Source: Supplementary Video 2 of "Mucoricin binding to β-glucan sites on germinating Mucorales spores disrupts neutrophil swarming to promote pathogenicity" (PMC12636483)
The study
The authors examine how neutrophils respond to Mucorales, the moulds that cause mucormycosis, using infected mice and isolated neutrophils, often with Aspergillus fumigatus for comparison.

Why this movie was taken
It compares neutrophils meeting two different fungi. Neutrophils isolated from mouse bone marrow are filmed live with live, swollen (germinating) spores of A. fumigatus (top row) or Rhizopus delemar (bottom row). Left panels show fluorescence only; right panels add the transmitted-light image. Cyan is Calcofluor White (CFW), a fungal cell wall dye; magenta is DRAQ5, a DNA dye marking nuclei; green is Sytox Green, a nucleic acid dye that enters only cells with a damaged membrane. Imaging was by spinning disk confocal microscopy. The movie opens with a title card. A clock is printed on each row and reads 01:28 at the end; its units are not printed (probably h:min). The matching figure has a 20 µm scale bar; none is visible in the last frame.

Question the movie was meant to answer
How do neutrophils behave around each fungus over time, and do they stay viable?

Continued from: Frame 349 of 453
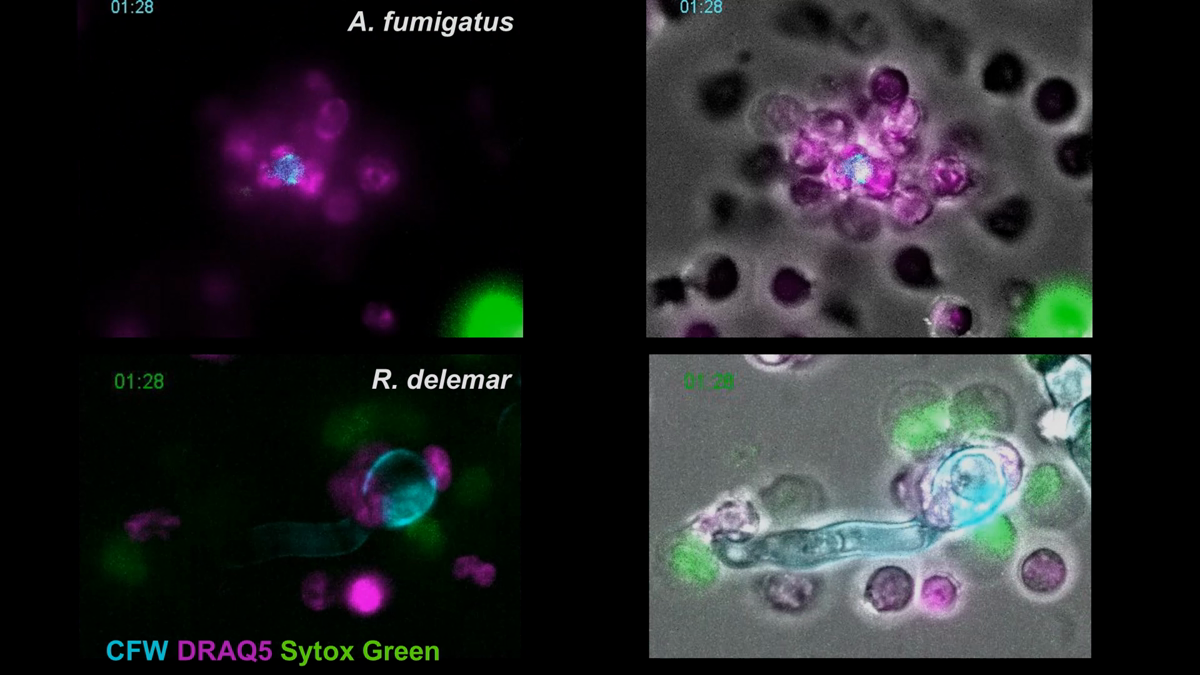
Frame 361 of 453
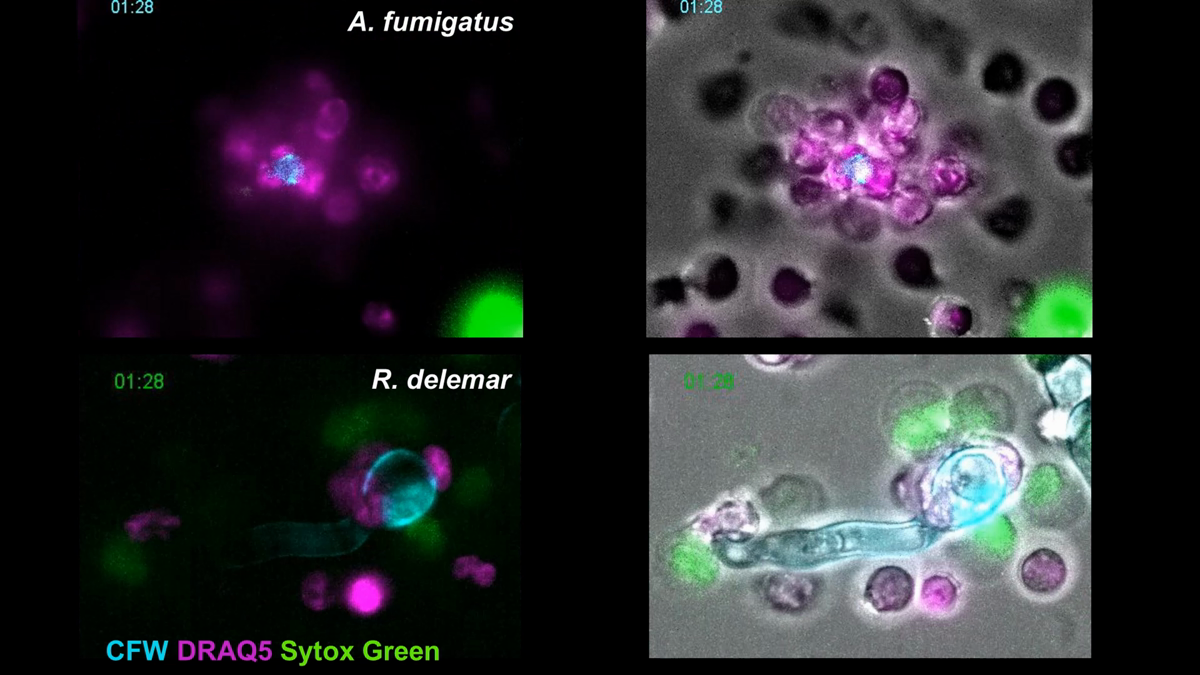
The neutrophils and both fungi do not change: the clock stays at 01:28, and every cell, Calcofluor White outline and Sytox-positive ghost holds its place. The movie is pausing on its last time point, so this stillness does not mean that the cells stopped moving or dying.

The held view does help in judging the survival contrast. The large Sytox patch at the edge of the *A. fumigatus* field shows that the dye was present and working there. The cluster's low signal is weaker evidence against leakage, however. The background in that row is cut to black, whereas the *R. delemar* row keeps a faint background in which a haze can show, and the cluster is partly out of focus. One margin cell there carries only a trace of Sytox although the same region stained strongly at one earlier time point, so leaky cells can be nearly invisible in this row. The safer reading is that most neutrophils on *A. fumigatus* keep DRAQ5-positive nuclei and show no strong membrane failure, with at least one leaky exception, while several on *R. delemar* are both swollen and leaky.

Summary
Neutrophils crawl to fungi, adhere and try to engulf or surround them; how they fared differed between the two cultures (clock probably h:min). On *A. fumigatus*, the few cells at one small, already germinating spore at 00:06 became a closed ring by 00:16 and a multilayered mass by 00:22, probably helped by signals between neutrophils. The mass covered the visible germ tubes, grew more slowly until about 00:40, later loosened, and still held the spore at 01:28. Most of its cells excluded Sytox Green, but at 01:18 the dye briefly showed a leaky cell at the margin and a strand leading from the spore; a trace stayed in a pale cell there to the end.

The *R. delemar* germling, too large for one cell to enclose, already carried neutrophils at 00:04. A thin collar stayed on its spore body and single cells held the tube tip and flank, while the early crowd at the tip dispersed. From about 00:34 pale balloons swelled around the collar; weak Sytox haze followed from about 00:44, and the tip cell rounded its nucleus, ballooned and leaked between 00:48 and 00:58. At 01:28 about five leaky ghosts lay beside neutrophils that still excluded Sytox. The tube never clearly lengthened.

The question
The movie answers it partly. Neutrophils engage both fungi, but build a lasting, layered cluster on *A. fumigatus* (frames 136 to 174, held in 294 and 361) and only a thin collar on *R. delemar*. There, several swell and lose membrane integrity (ballooning and first leakage by frame 239, more by 285, ghosts in 361), while others stay intact. Frame 294 exaggerates the loss, because Sytox and background rise together and then fall back. The *A. fumigatus* cluster is not free of damage: the one-time Sytox flash at 01:18 (frame 309) reveals at least one leaky cell, and that row's display hides weak signal. So more swollen, leaky cells are seen on *R. delemar*, but the size of the difference is uncertain. One field per fungus, unequal local cell density and no fungus-free control prevent a general survival estimate or proof of cause.

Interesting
1. Neutrophils on *R. delemar* round their nuclei and balloon before or as Sytox rises, and the dye stays within rounded limits. This suggests lytic swelling rather than completed NET release, although nuclear rounding and swelling also precede NETs in other work (PMC6138659) (moderately sure). Test with citrullinated histone staining, gasdermin D- or MLKL-deficient neutrophils, and killed spores or fungal supernatant to separate contact from secreted toxins.

2. The *A. fumigatus* cluster recruits cells probably beyond reach of the wall, whereas the *R. delemar* collar stays thin. In a companion movie of the same study, neutrophils form a broad cluster on *R. delemar* spores with mucoricin knocked down and on large β-glucan particles, but only a small one on control spores. The toxin may therefore limit clustering, though that is one field each, and density or target shape could contribute here (low confidence). Block the leukotriene B4 receptor, match cell density and track many spores of each fungus.

3. The Sytox strand from the *A. fumigatus* spore at 01:18 may be a germ tube whose membrane failed, hence fungal damage, or chromatin from a dead neutrophil (low confidence). The *R. delemar* tube does not lengthen through 01:28 and keeps a sharp outline even as attached neutrophils die; they may restrain it, or light or poor spore health may stop growth. Film each fungus alone and with neutrophils, with a fungal viability reporter, then remove the neutrophils and measure regrowth.

